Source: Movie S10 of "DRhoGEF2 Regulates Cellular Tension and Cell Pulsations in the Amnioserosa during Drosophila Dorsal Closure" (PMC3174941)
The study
The authors lower or raise the level of DRhoGEF2, an upstream regulator of Rho signalling, in living Drosophila embryos during dorsal closure. They examine the shape, movement and mechanics of the amnioserosa, the single layer of polygonal cells covering the dorsal side of the embryo, using time-lapse imaging and laser ablation.

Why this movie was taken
To look at Rho1 activity in amnioserosa cells when DRhoGEF2 is overexpressed. The embryo is c381Gal4/UAS-DRhoGEF2; UAS-PKNG58AeGFP, at an early stage of dorsal closure. c381Gal4 drives both transgenes in the amnioserosa. The single grey channel is PKNG58AeGFP, a GFP-based probe designed to detect active, GTP-bound Rho1. There is one panel. Confocal time-lapse, one frame every 30 s for 30 min, with a clock in minutes printed top left. Images in the paper are generally projections of Z-sections; this is not stated separately for this movie. No scale is given.

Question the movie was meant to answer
How is the Rho1 probe signal distributed in these cells over time, and does it bear any relation to cell shape?

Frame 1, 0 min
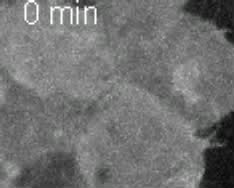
The amnioserosa is a single sheet of large, flat cells whose apical contractions help draw the flanking epidermis together during dorsal closure. In these cells, as known from other work, actomyosin assembles in pulses across the apical cortex, shrinks the apical face, then disperses. DRhoGEF2 acts upstream by loading Rho1 with GTP; Rho1-GTP then activates Rho kinase, and so myosin II, and the formin Diaphanous, which builds actin. Here extra DRhoGEF2 should push this pathway up, and the PKN-based probe should gather wherever active Rho1 holds it, against a background of unbound probe in the cytoplasm.

At the start, most of the probe is spread through broad, smooth-edged cells, with only faint enrichment along some margins. One cell stands out: the probe forms an irregular, elongated patch within its apical area, away from the obvious borders, consistent with a local medial pool of active Rho1. Membrane folding or thicker cytoplasm could also concentrate signal there, so its behaviour over time matters. Differences in overall brightness between cells probably reflect uneven transgene expression, and the very dark areas are probably cells with little or no probe. A single frame cannot yet say whether any cell is contracting.

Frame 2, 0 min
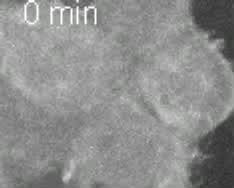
The medial probe patch has not lasted: the cell that carried it now shows only scattered faint patches across its apical area, while its margin has become a more distinct, rounded rim. This weakens a fixed fold as the explanation and suits a short-lived pool, in which Rho1 is loaded with GTP locally and then switched off by GAPs, releasing the probe. A moving fold or a shift in focal depth remains possible.

The same cell's outer edge, previously beyond the view, now curves inward against the dark neighbour. Apical contraction could draw it in, but so could tissue movement, so a link between patch and shape is still tentative. The rim might mark junctional Rho1 activity or simply cytoplasm and membrane seen on edge.

Elsewhere, a short, intense streak of probe has appeared at a cell margin beside a poorly labelled cell, possibly local Rho1 activity or a ruffle. The dark areas also brightened, so the general rise in signal cannot be read as more active Rho1.

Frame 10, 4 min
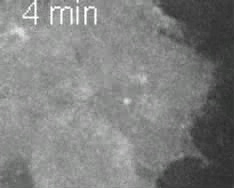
Rho1 signalling appears to go through a full pulse in and around the cell bordering the dark neighbour. At 1 to 1.5 min this cell is rounded, with only brief brightening along its outer and lower margin. At 2 min the probe gathers in ragged patches, mostly along its inner and upper borders, and within 30 s a few smaller foci lie inside its apical area. By 3 min the patches have condensed into bright clumps and streaks, and by the second 4 min frame they have dispersed to a few small foci in otherwise diffuse signal. Rise and loss within about two minutes suit local GTP loading of Rho1 followed by GAP-driven inactivation, even with DRhoGEF2 raised. Because the strongest streaks follow borders, the cortex of neighbouring cells may carry part of them.

Shape does not simply follow the patches. The outer margin moves inward mainly between 1.5 and 2.5 min, and surrounding cells shift the same way, so much of that is tissue movement. While the patches are brightest the margin is spiky but hardly moves; it advances only as they disperse, and the cell then dims. If Rho1 raises myosin II tension here, it does not visibly draw in the whole outline at once; myosin is not imaged. Membrane bunching could also brighten the streaks, so cause and effect remain open.

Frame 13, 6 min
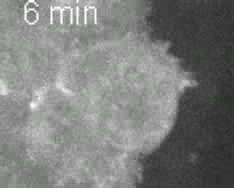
The cell bordering the dark neighbour seems to be between medial pulses, while its outline is remodelled. Its last foci of probe faded by 5 min. Over the same minute its pointed lower corner drew in, leaving a thin thread that was soon lost, which suggests membrane trailing from a retreating edge. By 6 min the outer margin is smoothly convex except for a few spikes, the brightest being a pointed tip that may still be anchored to the neighbour.

New probe streaks form from about 5.5 min on the opposite side, at and beyond the cell's inner border, and strengthen by 6 min. Active Rho1 has probably risen there, though a membrane fold could look similar. Part of the margin's displacement is tissue movement, perhaps a pull from cells on that side, but from 5 to 6 min the cell below hardly moves, so part is real retraction. The cell rounds up about a minute after its own pulse dispersed, which would fit a delayed response to Rho1, although passive recoil is possible too. As it rounds, its probe brightens by roughly a fifth while the cells on the inner side gain only a few per cent. A smooth rise like this suits cytoplasm gathering as the cell thickens, rather than local Rho1 activation.

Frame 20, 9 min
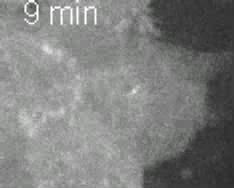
The cell bordering the dark neighbour turns from contracted to spread, and a medial Rho1 pulse runs through that turn. At 6.5 min the cell is compact, round and smooth. By 7 min the probe is patchy across its apical area, and within 30 s separate foci and short strands stand out as the outer edge starts to advance. By 8 min that edge has pushed well into the neighbour's territory, with a ragged margin and a drawn-out corner. A small landmark in that neighbour moves much less, so this is largely real expansion. The cell dims as it spreads, probably because its cytoplasm thins, another reason not to read overall brightness as Rho1 activity.

The foci meanwhile draw together into one compact medial clump, which stays strong for about a minute and then shrinks to a remnant by the second 9 min frame. The outer margin does not retract during this time: measured against the landmark, which drifts inward, it keeps advancing. So if the clump marks active Rho1, it gathers the cortex locally while the cell's outline still spreads. It could also be a local membrane fold.

The streaks near the inner border clumped, then faded; new ones now outline the adjacent cell, suggesting that neighbours pulse on their own schedules.

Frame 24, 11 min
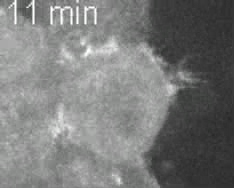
The cell bordering the dark neighbour retracts after its own medial Rho1 focus has faded, while active Rho1 seems to build around its inner side. The focus is gone by the first 10 min frame. The outer margin then draws back steadily, the cytoplasm brightens again, and the long corner shrinks to a bright tip with fine threads, probably membrane still attached to the neighbour. A landmark in that neighbour drifts the same way by about three-fifths of the distance, so more than half is tissue movement and the rest real retraction.

Meanwhile, the streaks outlining the adjacent cell gather into a bar, then a bright crescent and compact clump, and loosen by the second 11 min frame. A separate patch in the cell below brightens and fades, and streaks appear at the upper border within 30 s. Such local, staggered pulses suit Rho1 cycling, although folded membrane remains possible.

The retraction could be a delayed response to the medial focus or a pull from contracting neighbours. The bright tip may simply be bunched membrane.

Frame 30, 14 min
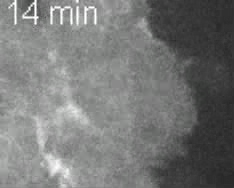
The cell bordering the dark neighbour fires a medial Rho1 pulse as it starts to spread, the same order as around 7 to 8 min, so the foci do not coincide with retraction of that edge. At the first 12 min time point the cell is rounded and at its brightest, its upper-border streaks are gone, and its bright tip has separated, probably as membrane left behind in the neighbour. Within 30 s, foci and short strands of probe appear across its apical area; they condense into one patch, loosen and vanish by 14 min.

Meanwhile the outer margin advances to the stranded fragment while the neighbour's landmark moves far less, so this is real spreading there. The inner-lower border, carrying a strong streak, moves into the cell as the cell below widens, so net area may change less. Stretch could trigger the pulse, or Rho1 tension could lag; neither is tested here.

By 14 min the cell is dim and smooth. Probe patches have appeared in the cell below, then a bright streak along its inner side, again staggered between neighbours, though folded membrane could contribute.

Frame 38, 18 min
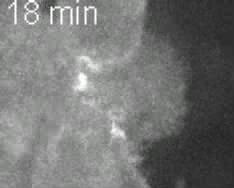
The cell bordering the dark neighbour completes another contraction and re-spreading, and medial Rho1 foci again break out at the turn between the two. From about 15 to 17 min its outer margin retracts, trailing spikes and fine threads that suggest membrane tethered to the neighbour. The cell below does not retract with it, so tissue movement alone is unlikely to explain this. The cytoplasm brightens broadly, probably because the cell thickens, while its apical area stays smooth; the strongest probe lies along the lower border, and much of that fades by 17 min. At the second 17 min frame, with the cell still compact, many small foci speckle its free half, somewhat weaker than those at 12.5 min. So the medial probe follows this contraction and precedes the spreading.

Within 30 s the outer edge starts to bulge out, and by the second 18 min frame the cell has spread and dimmed, with few foci left in its middle. The neighbours above and below now press into its inner part, leaving it wedge-shaped. Bright probe appears at this inner corner and along the lower border, condensing into clumps within 30 s. The medial foci may have gathered there, with active Rho1 tightening that side while the free side stretches, but squeezed, folded membrane could look the same, and whose cortex carries the signal is unclear.

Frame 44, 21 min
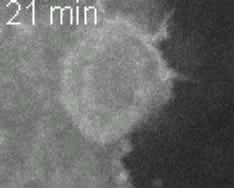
The cell bordering the dark neighbour reaches full spread, then draws back and rounds up after the probe clumps at its inner and lower borders have faded, the same delay that followed its earlier pulses. At 19 min those clumps, briefly joined by a strand, shrink while the free edge is drawn into a sharp point, probably tethered to the neighbour. By 20 min the point has retracted, leaving a thread that shortens to a bead and disappears, as expected of trailing membrane.

Probe now pulses elsewhere: in the cell above, along the cell below, then as streaks in the cells on the inner side, most of which fade by 21 min. Their contraction may have pulled this cell inward. As the point withdraws, the rest of the margin moves no farther than the neighbour's landmark, so at first only the point itself recoils and the remainder is tissue movement. From the second 20 min frame to the second 21 min frame the margin outruns the landmark, so roughly a third of that movement is real retraction.

The cell brightens as it rounds, with no strong medial foci. By 21 min it has a brighter rim with spikes on the free side and a dimmer centre. The rim may be cortical Rho1 or thicker cytoplasm around the nucleus.

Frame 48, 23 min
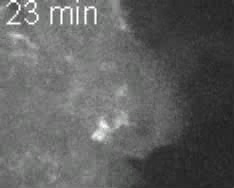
The cell bordering the dark neighbour launches another medial Rho1 pulse as it changes from rounded to spread, repeating the order seen around 7, 12 and 17 min. At the first 22 min time point it is still compact, with its spikes mostly withdrawn and probe in a smooth rim around a dimmer centre. Within 30 s its free edge pushes into the neighbour, whose landmark drifts the other way, and numerous foci and short strands break out across the free half. By 23 min these give way to a few bright clumps that consolidate toward the lower inner side as the upper ones fade.

This resembles a cortex gathering inward, probably by actomyosin flow, though clumps could also merge through local Rho1 activation and loss, or mark membrane folds. The cell stays spread and dims, so any contraction here is local or has yet to draw in the free edge. Stretch may trigger the pulse, but both begin within one frame interval, so their order is unresolved. A separate streak appears in a cell on the inner side.

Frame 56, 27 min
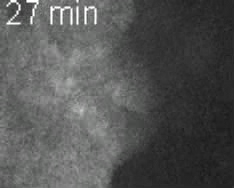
The cell bordering the dark neighbour contracts in the minutes after its 23 min Rho1 pulse, then fires another pulse while compact. By 24 min the probe clumps have broken into smaller foci along the lower inner side while the cell is still spread and at its dimmest. At 25 min a small, bright, smooth-edged area appears within it and by 26 min has widened into a ringed disc, leaving a paler skirt that tapers to a point. The disc may be the apical face bulging outward as it relaxes, or thick cytoplasm around the nucleus.

The free edge draws back throughout. The cell below retreats by a similar amount, so most of that is tissue movement, but the inner border moves the opposite way from 25 to 27 min and the skirt is lost, suggesting real narrowing. At the first 27 min time point the free side is rounded and foci cover the cell; within 30 s they loosen into faint patches and the cell dims.

As near 12 and 22 min, the foci break out at the compact stage and the cell then begins to dim. This time the free edge does not advance clearly relative to the cell below, so spreading is less certain. A lag between Rho1 activation and contraction fits, although focal shifts or membrane folds could contribute.

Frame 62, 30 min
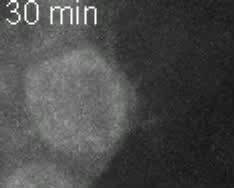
The cell bordering the dark neighbour ends its 27 min Rho1 pulse while spread, then retracts about a minute after the probe has dispersed. By 28 min only a few foci remain along its inner side, and by 29 min the probe is smooth and dim. The cell above briefly shows a bright patch, another staggered pulse.

From 29 min the free side tapers to a ragged point, then snaps back within the last 30 s, leaving only a faint trace, probably tethered membrane. Meanwhile a small bright area grows into an oval and then a broad, rimmed disc, as it did from 25 to 26 min. Because the disc widens as the free edge retracts, it is unlikely to outline a shrinking apical face. It more probably shows the cell body thickening, or its relaxed apical surface doming through the optical section; a focal shift could add to this, as the cell below also brightens.

Across the movie, the same sequence recurs about every five minutes: a compact, bright cell, medial foci, spreading as the foci gather and fade, then retraction. Rho1 activity and shape therefore appear coupled, without proof of cause. The whole field has faded late in the movie, so the cell's brightness is best judged against its neighbours.

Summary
Amnioserosa cells pull the dorsal tissue together by contracting their apical faces. DRhoGEF2 loads Rho1 with GTP; active Rho1 drives myosin II through Rho kinase and actin assembly through Diaphanous. Even with DRhoGEF2 raised, the Rho1 probe stayed mostly diffuse, with brief local foci and streaks. The cell bordering the dark neighbour repeated one sequence about every five minutes. It became compact, smooth and bright (about 7, 12, 17, 21.5–22, 26.5 and 30 min). Foci then broke out (about 7, 12.5, 17.5, 22.5 and 27 min; a border-rich pulse at 2–4 min fits less neatly) and usually drew together into clumps as the cell spread. They faded within one to two minutes, as expected if GAPs still switch Rho1 off, leaving the cell dim and spread (about 4.5, 9.5, 14.5, 18.5–19.5, 24 and 29 min). Then it retracted. Nearby cells and shared borders gained streaks or clumps on other schedules.

Tissue movement supplied much of the displacement, but a landmark in the neighbour showed that spreading near 8, 13, 19 and 22.5 min was real, and so was part of the retraction at 10–11.5 and 20.5–21.5 min. In wild-type amnioserosa, apical area oscillates with a period near 285 s in early closure (PMC4656187), so this rhythm is not obviously abnormal.

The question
The distribution is fairly clear: diffuse probe with transient, staggered medial foci and border streaks, rather than uniform enrichment. It also bears a repeated relation to shape. Foci appear at the compact stage, gather while the free edge advances, and are gone before it retracts one to two minutes later. The 17.5 min pulse, weak and brief, keeps this order; at 27 min the foci and dimming keep it, but the free edge does not clearly advance. At 2–4 min the margin hardly moved while patches were brightest and advanced as they faded. This differs from a simple rule in which the outline shrinks while Rho1 is active. The outline here is cytoplasmic, however, and the area covered by foci did shrink at 7–8.5 and 22.5–24 min, so the apex may contract while the cell body spreads beneath it. Folded membrane could mimic foci. With one cell followed and no myosin or membrane marker or control, cause cannot be assigned.

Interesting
Foci gathered while the outline spread, yet in wild-type cells myosin foci coalesce in anti-phase with apical area (PMC4656187). Either stretch activates Rho1, or the apex contracts and pushes cytoplasm outward below. The shrinking field of foci favours the second, with low confidence. Imaging an E-cadherin marker with the probe every few seconds would separate them.

A smooth, rimmed disc grew within the cell before foci returned (25–26 and 29–30 min). It may be the relaxed apical surface doming outward, perhaps as a bleb: amnioserosa cells with constitutively active myosin light chain kinase bleb, and some of their actin foci probably accompany bleb contraction (PMC3997421). A focal shift could contribute. Full Z-stacks with membrane and inert cytoplasmic markers would tell.

Retracting edges left spikes, threads and a detached bead or fragment (6, 10–12, 20–21 min). The cell may stay attached to its neighbour at discrete points while the edge between them slips. I am fairly sure of the tethers, unsure of their cause. Labelling E-cadherin and both cells' membranes would show whether junctions hold them.

